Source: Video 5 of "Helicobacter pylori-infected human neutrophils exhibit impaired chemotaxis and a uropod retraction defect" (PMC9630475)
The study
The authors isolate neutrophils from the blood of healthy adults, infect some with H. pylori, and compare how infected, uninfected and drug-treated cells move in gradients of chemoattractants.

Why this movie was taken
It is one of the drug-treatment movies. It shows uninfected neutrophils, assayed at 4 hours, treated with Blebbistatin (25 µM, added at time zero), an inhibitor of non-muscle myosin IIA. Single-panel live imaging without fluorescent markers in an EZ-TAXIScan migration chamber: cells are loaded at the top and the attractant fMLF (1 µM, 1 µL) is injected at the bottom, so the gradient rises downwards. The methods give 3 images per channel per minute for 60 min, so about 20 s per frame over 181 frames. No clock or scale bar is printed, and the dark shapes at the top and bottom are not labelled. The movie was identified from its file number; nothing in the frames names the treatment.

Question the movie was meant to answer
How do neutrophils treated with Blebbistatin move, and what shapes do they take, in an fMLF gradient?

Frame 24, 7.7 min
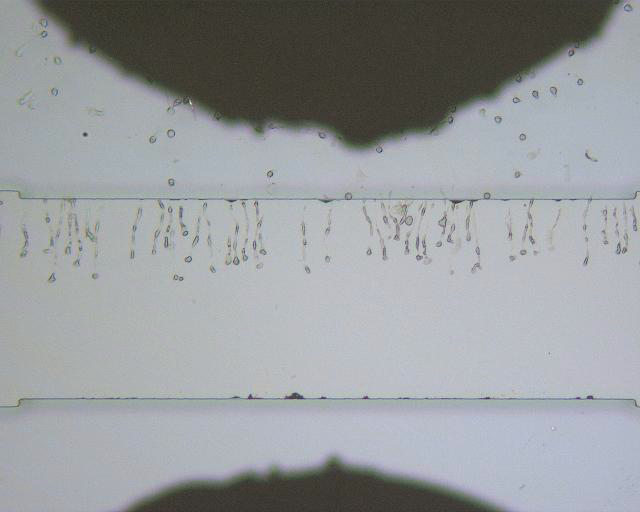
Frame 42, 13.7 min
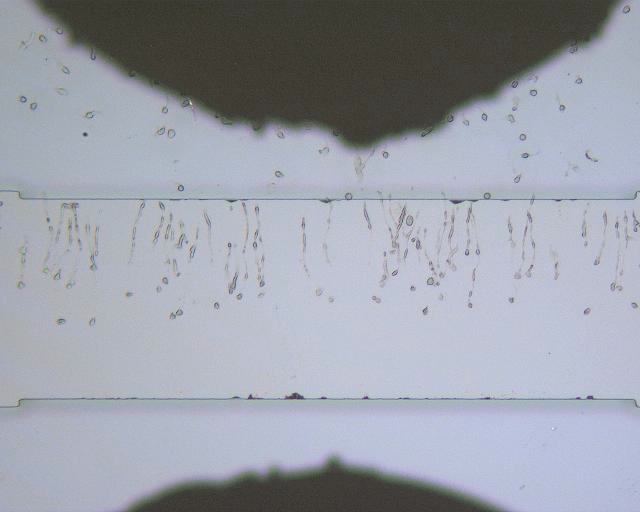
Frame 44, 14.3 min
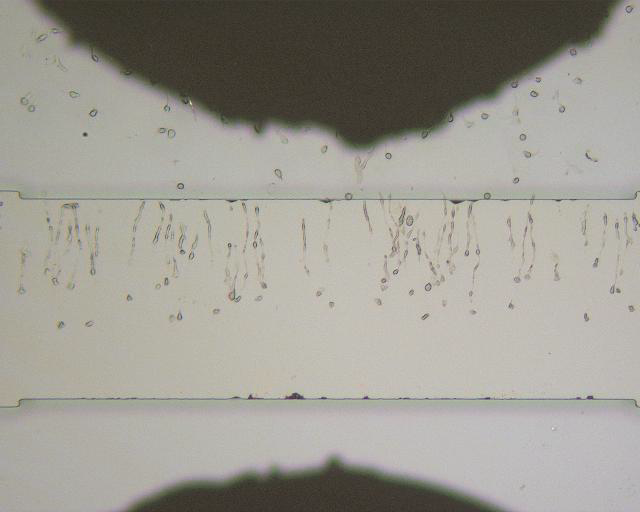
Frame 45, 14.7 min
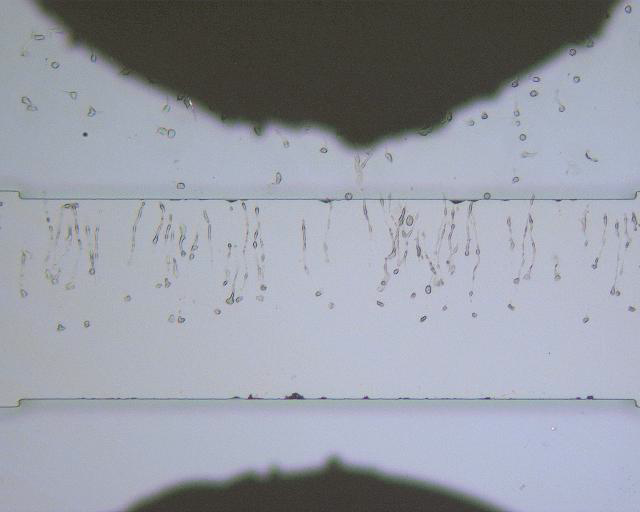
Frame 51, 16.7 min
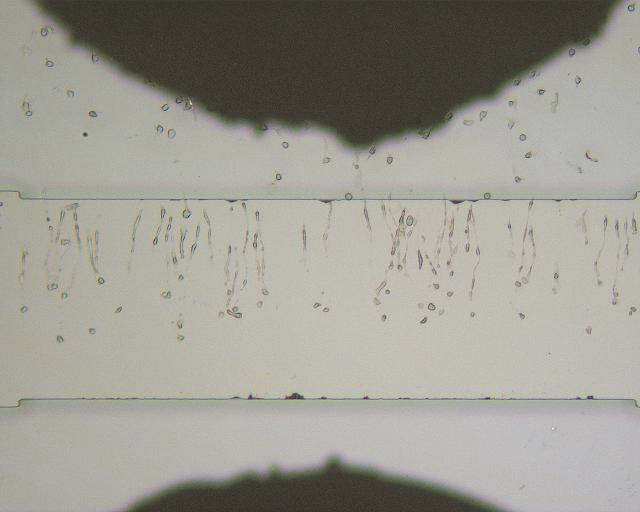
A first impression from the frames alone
The material left behind is not abandoned: the near third of the channel largely clears, so rears and detached-looking fronts both move toward the source. Seen in frames: at 13.7-22 min the near third is dense with anchored strands and spindles while rounded fronts travel far ahead with gaps behind. By 60 min few bodies remain there and many lie deeper. Inference: either most strands were continuous and the rear rejoined an existing front, or the cells were severed and the rear piece built its own new front. The second would mean both halves of a cut neutrophil can climb. The isolated stretched cell supports rejoining in one case, but fronts that reached the far border before their rears moved are harder to explain that way.

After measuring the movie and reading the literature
Torn neutrophils: both pieces climb the gradient
With myosin inhibited, some human neutrophils (8 of 15 that could be followed in three movies) stretch until they visibly part into a small front body and a larger rear body, both of which then move toward the attractant, while others stay in one long piece.

Limits first: without membrane or DNA dye, this movie cannot prove that a link is cut or say which piece holds the nucleus, and a body census did not settle it, because the same counter also rises in the untreated movie.

Neutrophils crawl by pushing at the front and squeezing the rear along with myosin II. Here the squeeze is inhibited: the rear stays, the front leaves, and the cell is drawn into a beaded strand. Is what stays near the entrance debris, the tail of a continuous cell, or something that moves by itself?

The clearance is real. Near-third area falls from 22,031 to 1,416 px between frames 24 and 181, and the far third rises from 204 to 7,418; drift is at most 1.3 px. Clearance alone proves little, since untreated cells leave the same region faster, as compact whole cells.

Single cells decide it. Of 10 followed in Video 5, 6 visibly part and in 5 both bodies advance; 3 stay continuous and 1 is unclear. The front is small, usually 51-103 px against 194-238 for three intact cells. In cell E the front reaches the far wall by about frame 82 with its rear still near the entrance; the rear then branches and moves from y 238 to about 322. Rear C also makes side protrusions and follows at 3.5 px/min against 4.0 for its front. Against this, one rear hardly moves before frame 96, and several fronts stall in the far half.

It repeats in both other Blebbistatin movies: 2 of 3 followed cells in Video 9 and 1 of 2 in Video 6, though Video 6 clears only partly and one Video 9 rear simply catches its front. No such strands appear in untreated Video 1, and Y-27632 Video 7 is mostly compact. Overall, 8 of 15 give two advancing bodies. These were chosen for visibility, so this is not a rate.

The first reader's either/or is therefore partly right: both routes occur. Why the rear makes a new front is untested.

The paper reports elongation and failed uropod retraction. Figures 1, 5, 6 and 7 show long cells and two-ended ruffles but no separated pieces, and the passages read do not describe any. Fixed cells show nuclei in forward bodies, so fronts may be nucleated. The nearest paper opened is dendritic cells rupturing into motile pieces when retraction fails. Neutrophil type, direct myosin inhibition and front-rear parting remain new; work recalled but unopened may cover the principle.

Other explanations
(1) Unresolved thin tether, rear later rejoining. For: strands lie near the detection limit, and 3 of 10 Video 5 cells are visibly continuous; one Video 9 rear catches its front. Against: rears C and E make side fronts with no visible link; E front is about 150 px ahead; Video 9 x about 210 parts cleanly and the gap widens. As sole explanation about 10%.
(2) Two cells in one column. For: the entrance is crowded. Against: A, C and Video 9 x about 210 are each one body at first and are drawn out continuously before parting; fronts are about a third to a half of whole-cell area. As main explanation about 5%; may affect crowded columns.
(3) Focus, drift or recording artefact: drift at most 1.3 px, no repeats, not seen in Video 1. About 2%.
(4) Passive flow: nearby debris dots stay still while bodies change direction. About 3%.

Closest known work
Nearest opened: PMC7265309 (Kopf 2020; passages). Mouse dendritic cells lacking microtubules or Lfc rupture into motile pieces and 'migratory cytoplasts' along a chemokine gradient, more than 25% of Lfc-null cells in branched channels; a Y-27632 plus nocodazole cell also ruptures. Same: impaired actomyosin retraction, motile pieces in a gradient. Left as new: human neutrophils, direct myosin II inhibition alone, separation along one front-rear axis rather than between competing protrusions, and the rear body's later advance toward fMLF.
Abstracts only: PMC4552846 (needle-cut leukocyte fragments bleb); PMC13419584 (preprint, motile neutrophil cytoplasts in lung capillaries); PMC3808352 (filamin-A-null neutrophils fail to retract the uropod).
From memory, not opened, leads only: Houk 2012 (cutting the tether lets the cell body protrude again), Malawista's motile neutrophil cytokineplasts, Dictyostelium lacking myosin II splitting by traction. The first two would cover much of the principle.

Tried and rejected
Object counting as proof of splitting: objects merge at the entrance and the count also rises in the untreated movie. Area per third as proof: untreated cells also clear the near third, faster. Separate tracks for fronts A and B: bodies touch, so frames were used. The idea that fronts lack a nucleus, in my first draft: dropped, because fixed cells show forward nuclei. Whole-cell area: only 3 usable cells. Speeds left in pixels, no scale bar.

